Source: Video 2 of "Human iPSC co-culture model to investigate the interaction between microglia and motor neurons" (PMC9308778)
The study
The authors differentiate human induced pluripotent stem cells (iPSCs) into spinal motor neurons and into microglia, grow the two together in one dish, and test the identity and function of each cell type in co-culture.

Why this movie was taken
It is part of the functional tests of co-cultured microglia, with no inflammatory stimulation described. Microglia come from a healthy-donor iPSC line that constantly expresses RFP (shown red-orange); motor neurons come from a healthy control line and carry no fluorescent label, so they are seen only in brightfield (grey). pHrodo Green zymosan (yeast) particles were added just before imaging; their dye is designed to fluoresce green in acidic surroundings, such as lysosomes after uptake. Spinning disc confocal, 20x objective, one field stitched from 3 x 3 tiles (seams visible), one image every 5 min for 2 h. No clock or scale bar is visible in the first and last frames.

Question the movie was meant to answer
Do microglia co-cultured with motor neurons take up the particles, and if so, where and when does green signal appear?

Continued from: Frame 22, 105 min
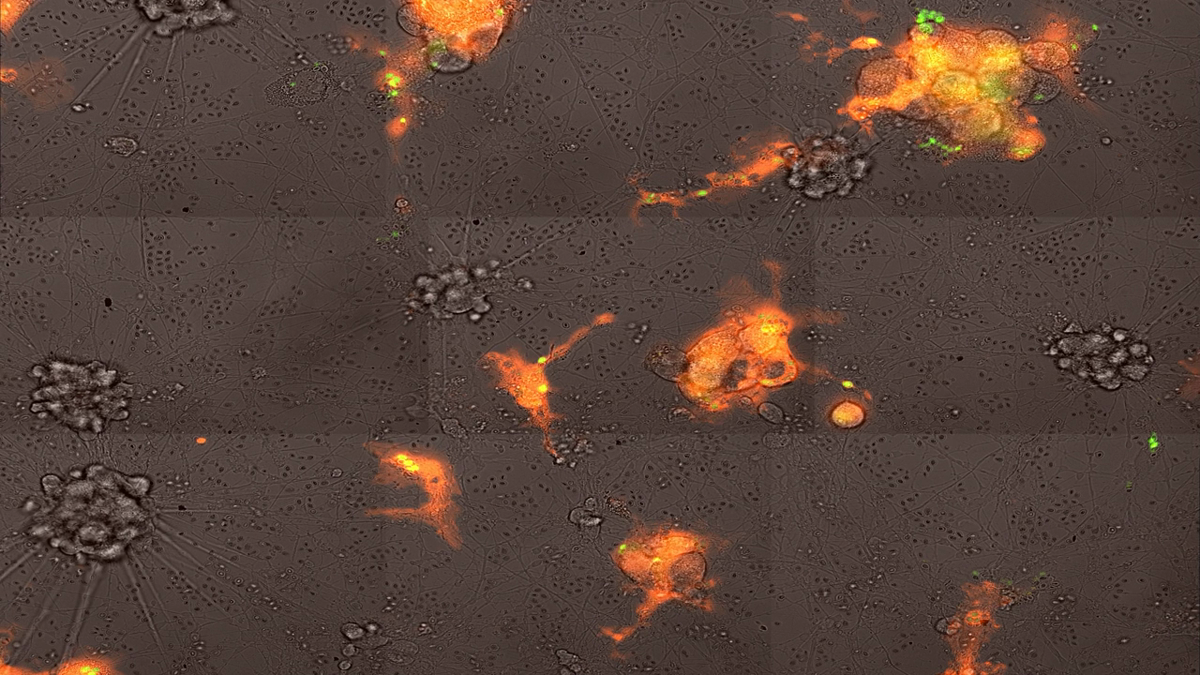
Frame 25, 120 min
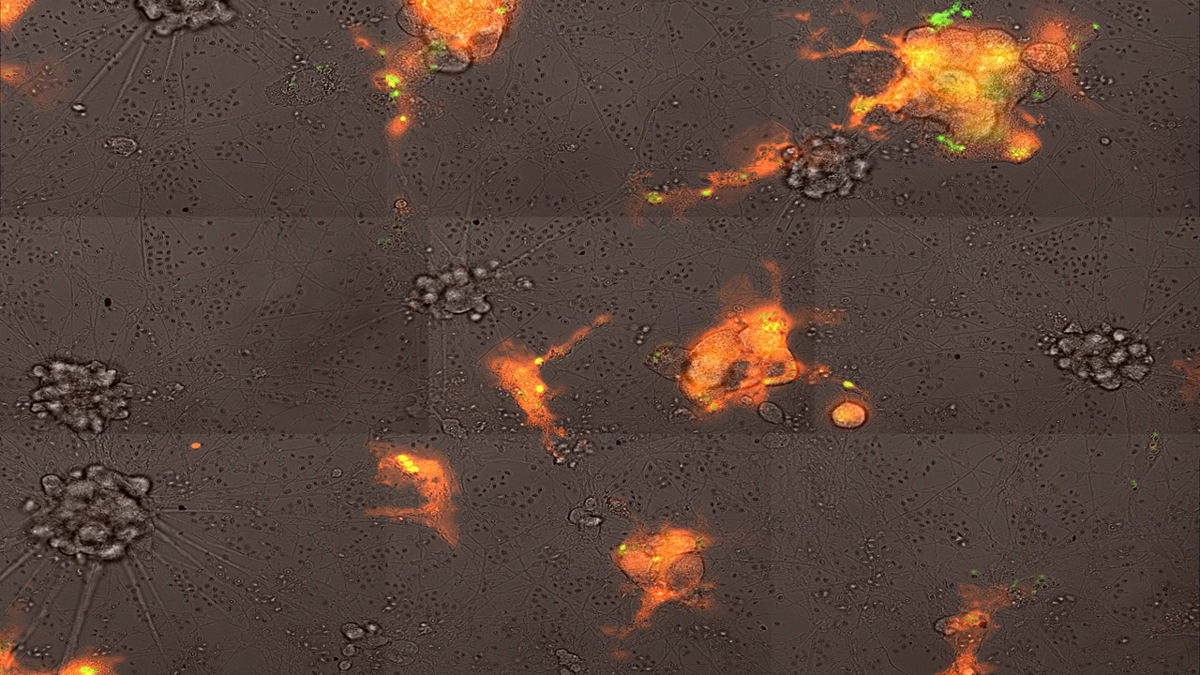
Microglia end the two hours still feeding: established phagosomes stay acidic, newer ones brighten and the cells keep reworking their edges. In the neuron-anchored cell's free end, the small pHrodo spots visible since about 60 min draw together and brighten into one compact group, so this is older cargo maturing and gathering out in the arm rather than a new arrival. The central cell keeps its two bright spots and shows several faint ones across its body, and the lower-right microglia's lit vacuoles strengthen. At its attached end, the neuron-anchored cell spreads a thin sheet with a ring-shaped ruffle, possibly a macropinocytic or phagocytic cup, though no particle is visible inside.

The upper-right cluster extends a branched arm outward, and its other arm, its vacuoles now brighter with pHrodo, spreads toward the neighbouring motor neuron clump, which stays intact. A rounded cell between them loses most of its RFP between 110 and 115 min yet keeps its outline, suggesting leakage of cytosolic RFP and perhaps death, with cause unknown.

The isolated signal outside RFP nearly vanishes by 120 min although its particles remain in place and look sharper, so focus or lost acidity is likelier than movement. A few faint specks also light beside the granular remnant at the middle cluster. Neither counts as microglial uptake. Spots that replace vacuoles inside RFP-filled cells remain the solid evidence.

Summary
RFP-expressing microglia live on a neurite mesh laid down by clumped motor neurons, as single branched cells and as clusters. They search mainly by reshaping: from 5 min single cells extended, ruffled and withdrew arms while staying largely in place, as dark specks, probably zymosan, settled through the first hour. In other phagocytes, actin-driven membrane wraps a particle, then proton pumping and lysosome fusion acidify the phagosome. Here both stages leave a trace: particle-sized holes open in the RFP, then pHrodo fills them.

Such vacuoles were present in four places by 15 min. Distinct spots replaced them in two single microglia by 20 min, in a cluster process by 25 min and in the neuron-anchored cell by 45 to 50 min; the three-armed cell's spot appeared by 35 min. Several cells and cluster lobes then gained more spots, and the lower-right microglia followed from about 95 min. Many spots persisted to 120 min while cell edges kept moving. One spot moved inward from 70 to 105 min; others matured and gathered within an arm. Some cells lost RFP, while motor neuron clumps showed no obvious disruption.

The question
The movie answers mostly yes. Spots within RFP-filled single cells, absent at 0 min and preceded by RFP-free vacuoles at the same sites, strongly support uptake and acidification by microglia near motor neurons. Clear spots appear from 20 min, in cell bodies and in processes. Clusters are harder to read: their diffuse signal at 0 min faded over the first 15 to 20 min, as bleaching autofluorescence would, but discrete spots appeared in their lobes and arms later. Signal beside the upper-right cluster and at isolated sites lies outside clear RFP, some of it over flattened, granular, RFP-poor cells, so its source is unresolved. Without z-sections, an uptake blocker or microglia cultured alone, the movie cannot exclude every surface-bound particle or show how neurons affect uptake.

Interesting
The delay from visible vacuole to acid signal ranged from about 5 min in the cell below the upper cluster to about 30 min in the neuron-anchored cell, whose later vacuoles lit within about 10 min without leaving its free end. This suggests that maturation is local and set by each phagosome, perhaps by when it closes or meets lysosomes. The order is clear, the cause uncertain; faster z-stacks with a lysosome marker and a pH-insensitive particle label would separate closure, transport and acidification.

Most single microglia acquire few bright spots, staggered over tens of minutes, despite abundant specks. Capture may be limited by contact or receptors; dark vacuoles show that some particles are inside but not yet acidic. Dual-labelled particles, Dectin-1 blockade and V-ATPase inhibition would distinguish these.

A rounded microglial cell lost RFP within 5 min (55 to 60 min), leaving a granular remnant, without a distinct preceding pHrodo spot; another vanished into debris by 70 min. This suggests lytic death, from stress, imaging light or zymosan signalling. Death is likely, its cause unknown; a membrane-impermeant dye, no-zymosan and low-light controls, and inhibitors of pyroptosis could test it.

